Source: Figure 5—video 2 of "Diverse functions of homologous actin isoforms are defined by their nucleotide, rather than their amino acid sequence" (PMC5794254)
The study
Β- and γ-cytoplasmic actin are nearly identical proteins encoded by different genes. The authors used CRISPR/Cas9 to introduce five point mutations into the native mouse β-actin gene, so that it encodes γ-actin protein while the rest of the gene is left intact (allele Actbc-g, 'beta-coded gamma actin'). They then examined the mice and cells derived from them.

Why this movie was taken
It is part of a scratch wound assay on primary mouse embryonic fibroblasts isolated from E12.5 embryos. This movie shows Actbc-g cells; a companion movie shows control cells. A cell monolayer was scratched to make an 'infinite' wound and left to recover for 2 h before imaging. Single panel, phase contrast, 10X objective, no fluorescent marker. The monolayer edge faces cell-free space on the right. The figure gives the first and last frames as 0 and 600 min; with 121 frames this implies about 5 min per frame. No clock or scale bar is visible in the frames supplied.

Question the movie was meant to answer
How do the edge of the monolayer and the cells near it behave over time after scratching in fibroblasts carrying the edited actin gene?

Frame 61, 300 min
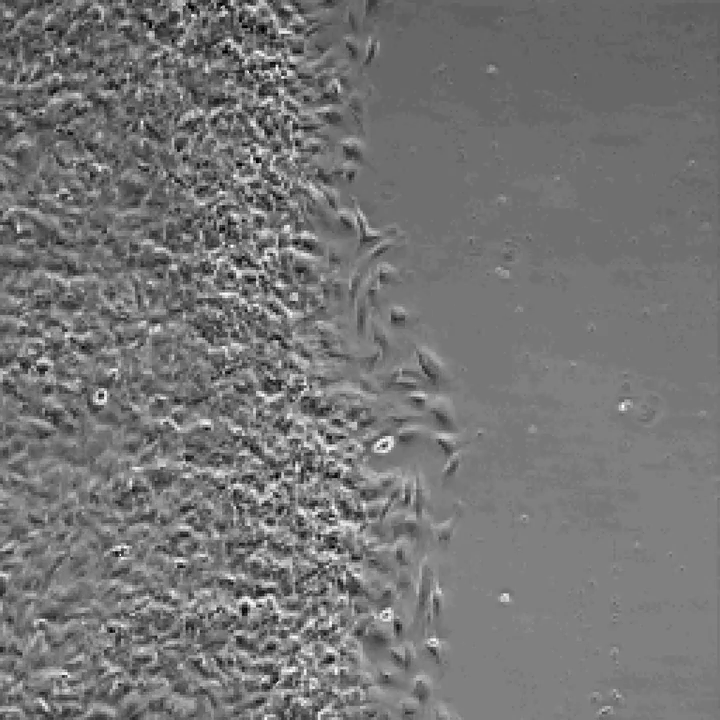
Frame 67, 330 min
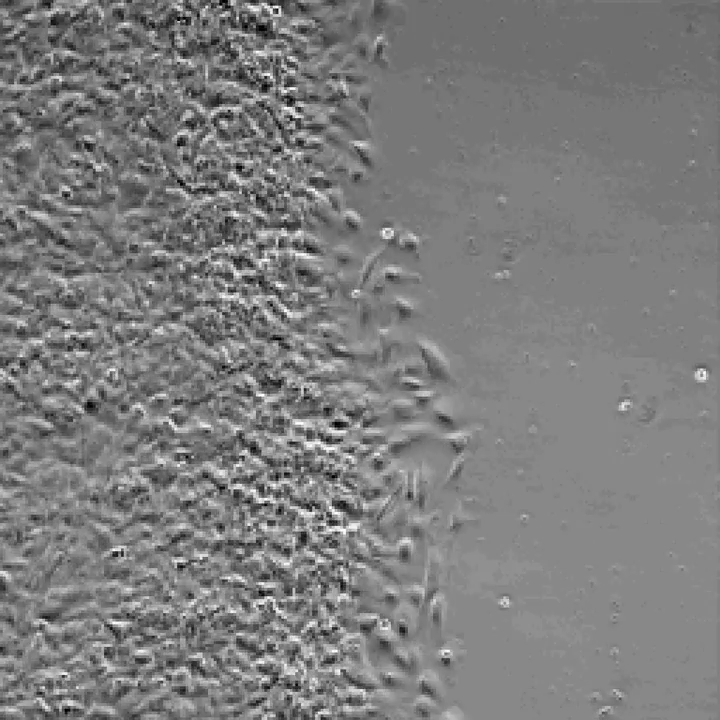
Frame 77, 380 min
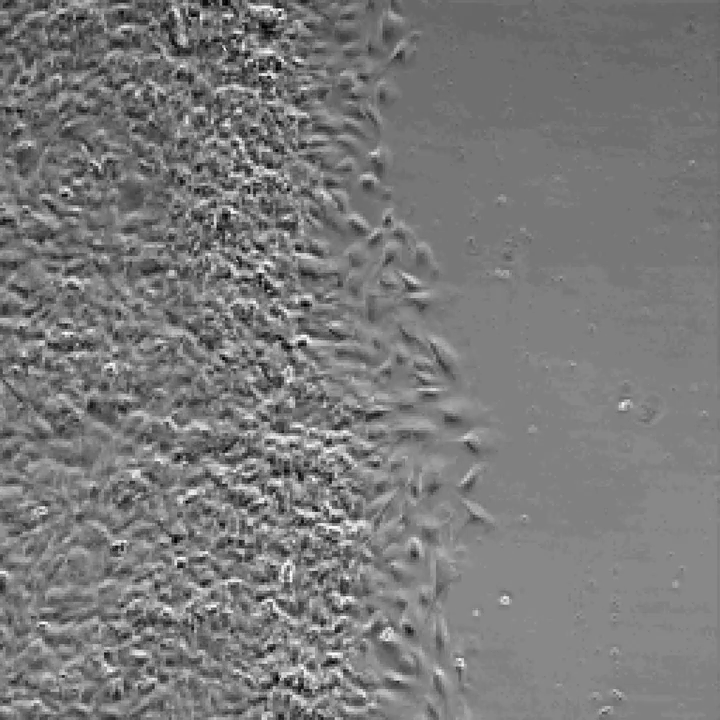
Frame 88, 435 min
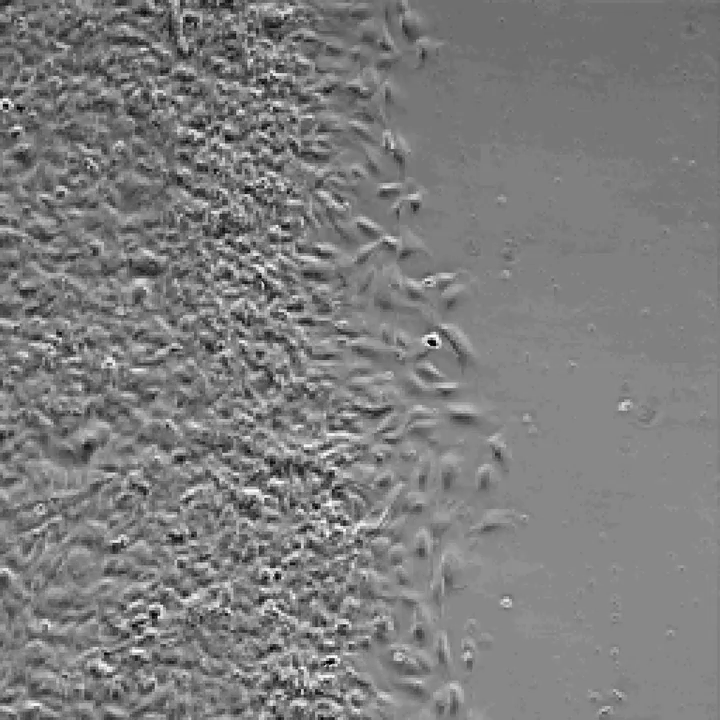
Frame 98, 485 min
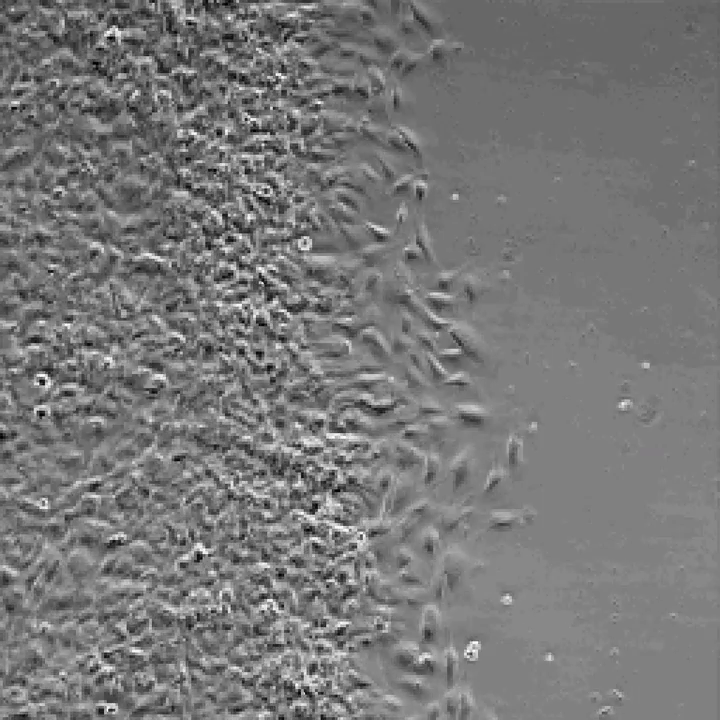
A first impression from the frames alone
Crowded band stops at a sharp, almost fixed border that follows the original scratch line. Seen: from about 290-340 min the change from packed, refractile cells to flat, separate cells is abrupt. Its border then barely moves while the loose zone outside it keeps widening. The border keeps the stepped contour of the edge at 0 min. In the lower half it lies almost on the original edge, and in the upper half only a little beyond it. Known: monolayers deposit matrix, and scratching can remove or alter it. Inference: cells may switch from a packed to a spread state on crossing from their own matrix onto the scratched surface. Alternatively, a piled-up or scratch-compacted rim may release cells only slowly. The notes describe a lagging band but not this coincidence with the wound line.

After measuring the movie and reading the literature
Crowded cells stay put while edge cells spread
In two movies of scratched mouse fibroblast sheets, one normal and one gene-edited, the dense part of the sheet hardly moves for ten hours while cells from its outer rim creep out and flatten, so the border between crowded and loose cells stays near the starting edge.

What cannot be tested here comes first: there is no nuclear or matrix stain and no barrier-removal comparison, so the cause of the border is inferred.

The observation holds. From about 310 to 565 min the crowded border moved less than half as far as the front in 11 of 11 bands at three texture levels, with a median move of 1-7 px against 76 px for the front. 'Fixed' is true of the median rather than of every band: it stayed within 15 px in 5-8 of 11, the rest scattering both inward and outward. Over the full ten hours it moved under 20 px in only 4-7 of 11 bands. It ends 13 px inside the 0 min edge in the lower half and 15 px beyond it in the upper half. A step describes the change better than a ramp in 6-10 of 11 bands, over a few cell widths.

The lag repeats in the one other movie, the wild-type control (10-11 of 11 bands). The sharpness and the likeness to the starting contour do not clearly repeat: a step wins in 4-6 of 11 bands, and the border fits the current front as well as the starting edge.

The simplest account is that the interior is not recruited. Deeper than 80 px, 0 of 273 accepted patch tracks in edited cells and 0 of 213 in wild type moved more than 10 px outward in two hours, while 29 of 44 and 28 of 39 did just outside the edge. Kymographs agree. Two results narrow this. Wild-type cells are mobilised deeper, with a slow creep at 80-120 px, and their speed at the edge line does not fall, whereas it falls by two thirds in edited cells. The flow field also cannot account for the full front advance, so I claim no cell budget.

A matrix boundary is possible but weak: the scratch preceded imaging by 2 h, the border crosses the 0 min edge in opposite senses in the two halves, and wild type shows no preference for the starting contour. A scratch-damaged rim may contribute; endothelial work found larger marginal cells after scratching but not after barrier removal.

The paper reports front rate and directionality only; its Figure 5 overlay shows the coincidence without comment. Quiet dense cells behind a moving front are known. This is a new case of a known kind, in one movie per genotype.

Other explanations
1. Matrix or substrate boundary at the scratch. Not tested: no matrix label, and the scratch line itself is not seen, since imaging began 2 h later. For: in edited cells the border follows the 0 min contour better than the later front and has no net advance after 300 min. Against: that preference is absent in wild type; mean border ends +15 px outside the 0 min edge in the upper half and -13 px inside it in the lower half; speed rises gradually with distance. Likelihood 0.12.
2. Piled-up or scratch-injured rim that releases cells slowly. Not tested without a barrier assay. For: texture peaks just inside the edge in edited cells (about 37-40 against 27 deeper); the upper edge at frame 1 is bright and smooth, as if curled; scratching, not barrier removal, gave larger marginal cells in endothelium. Against: little such peak in wild type, which lags as well. Likelihood 0.2.
3. Threshold or display artefact. Against: tracks and kymographs that use no threshold agree, and the same curves see the front move 145-175 px. For: individual band positions scatter by 20-30 px or more, with outliers to 79 px. Likelihood 0.05.
4. Effect of the edited actin gene. The lag is in both, so not needed. The sharper border and shallower mobile rim in edited cells could be genotype, density or edge shape; one movie each cannot tell.

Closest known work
Nearest: PMC8064576 (opened, passages), pulmonary endothelium: after a scratch, marginal cells spread larger than cells away from the edge, but not after insert removal. Same: spread edge cells in front of smaller inner ones. Differs: endothelium, no border tracked, and it favours scratch injury.
PMC5990758 (opened, passages), cell monolayer strips with division inhibited: zero speed and initial density far from the front, lower density and higher speed near it. Same kind of profile. Differs: motion reaches millimetres inward; here the movement found is within about 80 px (edited) to 120 px (wild type) of the edge.
PMC4208362 and PMC4185435 (opened, passages), 3T3 scratch assays: front position and pair correlation; both say density profiles were made elsewhere. Those earlier profile papers were not opened. No stationary border in the passages read.
PMC7996888 (opened, passages): wound-edge tracking only.
PMC7591531: abstract only.
Left as new: only the measurement that, in these two primary fibroblast movies, the crowded border lags the front so strongly over 10 h.

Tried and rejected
Drift or splice artefact: about 2.5 px only. Outermost-pixel contour of the crowded zone: tripped by loose cells and debris. Whole-pixel two-frame flow: rounds slow motion to zero; replaced by four-frame subpixel flow, then by forward-backward patch tracks. Advected tracers: fail to account for the front, so my idea that the whole loose zone comes from a strip of fixed width is not claimed. The 'supply dries up' reading of falling edge speed: holds in edited cells, not in wild type, so dropped as a general claim. Control step test failed once and was rerun. Ten literature searches found no paper on a fixed border; the search sees titles and abstracts only.

